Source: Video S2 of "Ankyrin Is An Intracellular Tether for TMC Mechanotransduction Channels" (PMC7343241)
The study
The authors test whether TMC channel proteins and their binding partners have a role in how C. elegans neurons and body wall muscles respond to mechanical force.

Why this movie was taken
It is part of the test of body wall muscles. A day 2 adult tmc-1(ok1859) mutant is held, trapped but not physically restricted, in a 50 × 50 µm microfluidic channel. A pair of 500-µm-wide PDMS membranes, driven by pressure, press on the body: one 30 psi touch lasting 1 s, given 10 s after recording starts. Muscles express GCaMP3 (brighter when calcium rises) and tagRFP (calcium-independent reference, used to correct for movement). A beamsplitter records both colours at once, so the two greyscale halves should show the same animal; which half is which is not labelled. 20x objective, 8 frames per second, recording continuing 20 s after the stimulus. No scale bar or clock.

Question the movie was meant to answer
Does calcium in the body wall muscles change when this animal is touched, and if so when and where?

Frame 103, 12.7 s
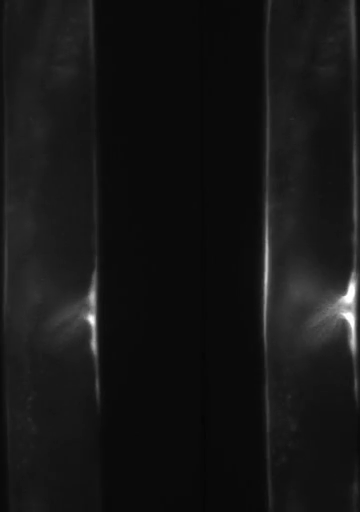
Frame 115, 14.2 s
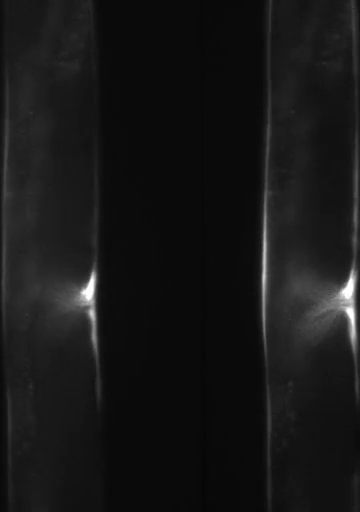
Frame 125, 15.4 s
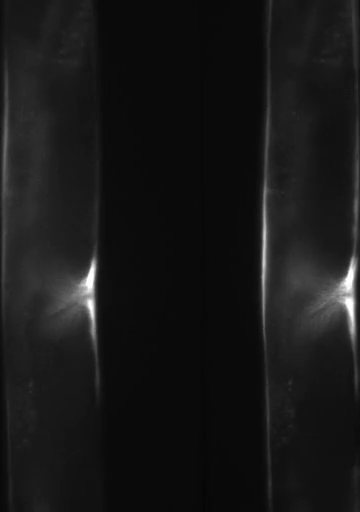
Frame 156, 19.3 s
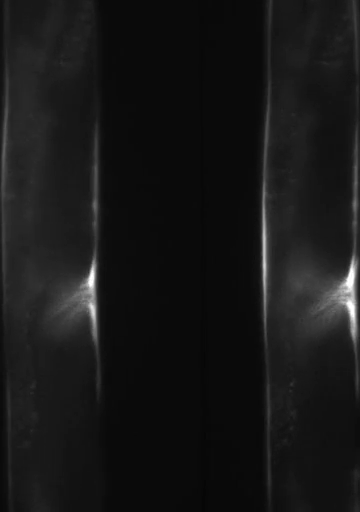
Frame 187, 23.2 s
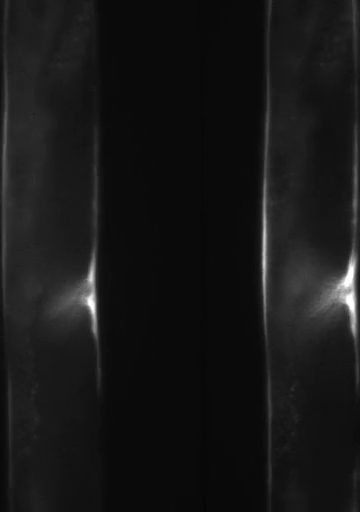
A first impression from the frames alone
After the press the vulval muscles enter a high-calcium state lasting about 10 s without laying an egg. Seen: vulval GCaMP3 rises a second time from about 12.8 s, reaches the recording ceiling in one group, and stays high with dips until about 23 s. It then falls in both groups over about a second. The pre-touch episode was weaker and lasted only a few seconds. No egg emerges. Established: vulval twitches without egg release occur with body bends [PMC5142809], and raised internal pressure activates the egg-laying circuit [PMC12633729]. Inference: a 1 s squeeze may switch the circuit into a prolonged active state, with the muscle failing to open the slit or no egg being positioned. Spontaneous onset about 1.5 s after release is equally possible here.

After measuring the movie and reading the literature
Long vulval muscle calcium after a brief squeeze
In both of the two worms filmed, the egg-laying (vulval) muscles held high calcium until about 12 seconds after a one-second squeeze ended and no egg was seen, but with one squeeze per worm and no unsqueezed control the cause is untested.

There is no sham press and only one press per worm, so cause cannot be tested here. What can be said is that in 2 of 2 animals, and 4 of 4 vulval muscle groups, calcium was high for more than ten seconds after the squeeze.

In the main movie, after tracking the worm and using unsaturated pixels, the green/red ratio of the vulval tips goes from 0.28 before touch to 0.8-0.9, crossing half-height at 12.8 s and back at 23.5 s; the inward fibres double. Saturation, misalignment and tissue background do not explain it. An earlier spontaneous episode involved the tips only. Published work links tip twitches to vm1 cells and egg release to vm1 plus vm2; which cells act here is inference.

The timing evidence is mixed. The first reader placed onset 1.5 s after release; in fact the mutant's tips already brighten within the press. But 9 of 76 earlier windows rose as fast, and compression may add to it. In the presumed wild type, the upper muscle was quiet, then rose in the press faster than in any of 76 earlier windows, and stayed high to about 23.7 s. Its lower muscle did the opposite: it was twitching beforehand, fell during the press and rose only after release. A link to the press is therefore likely (about 65%), not shown.

Mechanism is open. Injection that mimics egg accumulation activates vulval muscles early (reported in PMC12633729), so direct stretch is plausible. Alternatively, motor neurons that bend the body could drive the vulva: in the mutant it follows the muscle just below (r=0.92), while in wild type coupling is 0.83 above the vulva and 0.36 below. An 'egg-laying active state' is not demonstrated, since no neuron was imaged. No egg was seen; the mutant's gap never widens, whereas the wild type's does by about a quarter.

The paper does not report this. Fig 3E's boxes omit the vulva; Fig S1C shows only that vulval muscles contain TMC-1; Fig S3 concerns strength.

What is left as new is small but checkable: an external squeeze rather than injection, and a vulval response in one presumed tmc-1 mutant no smaller than in one presumed wild type, although the paper says the mutant's body wall response is lost. Genotype rests on file order. Scoring the vulva in the authors' 11-16 existing recordings per genotype would test repeatability; sham presses and eggless worms would test cause.

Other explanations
1) Spontaneous episode, about 35%. For: mutant episode at 2-7 s, wild-type lower-muscle twitches before touch, 9 of 76 mutant pre-touch windows as steep; active phases of about 2 min recur about every 20 min (PMC6363226). Against: all 4 groups are high after the press in both animals; the wild-type upper rise is matched in 0 of 76 pre-touch windows.
2) Locomotor coupling (ventral motor neurons drive vm1 with ventral body wall muscle during a long bend), about 30%; compatible with the press as trigger. For: mutant tips track muscle just below the vulva (r=0.99 before, 0.92 after), and the opposite wall lights up as the vulva goes dark at 24-29 s. In wild type the muscle above the vulva correlates at 0.83 after. Against: the mutant region adjoins the vulva and may share light; mutant muscle above the vulva stays low until about 18 s (r=0.33); wild-type muscle below falls to about 0.6 at 16-17 s while the vulva stays high (r=0.36 after, -0.84 before).
3) Optical artefact: under 5% for the plateau; about 35% that the mutant's within-press rise is partly compression.
4) Failed egg laying for lack of a positioned egg: not testable, eggs not visible.

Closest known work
NEAREST OPENED: PMC12633729, which describes Medrano and Collins 2023: acute injection mimicking stretch from eggs is sufficient to induce egg-laying circuit activity, 'vulval muscles among the first to respond'. Same: mechanical load, then vulval muscle activity. Left as new: a brief external squeeze, a roughly 11-12 s state after it, and its presence in a presumed tmc-1 mutant (1 animal). The 2023 paper itself was not found.
PMC5142809 (opened): twitches without egg release, brightest at vm1 tips, phased with ventral contraction; eggs promote the active state; transients are wider without HSN. No applied force.
PMC6363226 (opened): egg release goes with vm1+vm2 transients; activity without release is common.
PMC8369342 (opened): harsh touch lowers egg laying in wild type, not in tmc-1; chip used for ALA, no vulval imaging. It cites Yue 2018 (TMC-1 leak in vulval muscle and HSN), not found.
PMC5575793 (keyword passages): device paper, no vulval response found. PMC8864752: not openable.

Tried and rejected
Duplicate or spliced frames: none. Plateau made by saturation, offset or tissue background: rejected. Vertical sliding: removed with tagRFP tracking. A sharp onset in the press as a general rule: rejected, 3 of 4 groups, and exceptional in only 1. Body wall coupling as full account: strong in the mutant, mixed in wild type. Shared dip rhythm: times differ between animals. Vulval opening: mutant gap 15-20 px throughout; wild-type gap widens from about 38 to 48 px (frames about 141-156, and in the press), no egg seen.

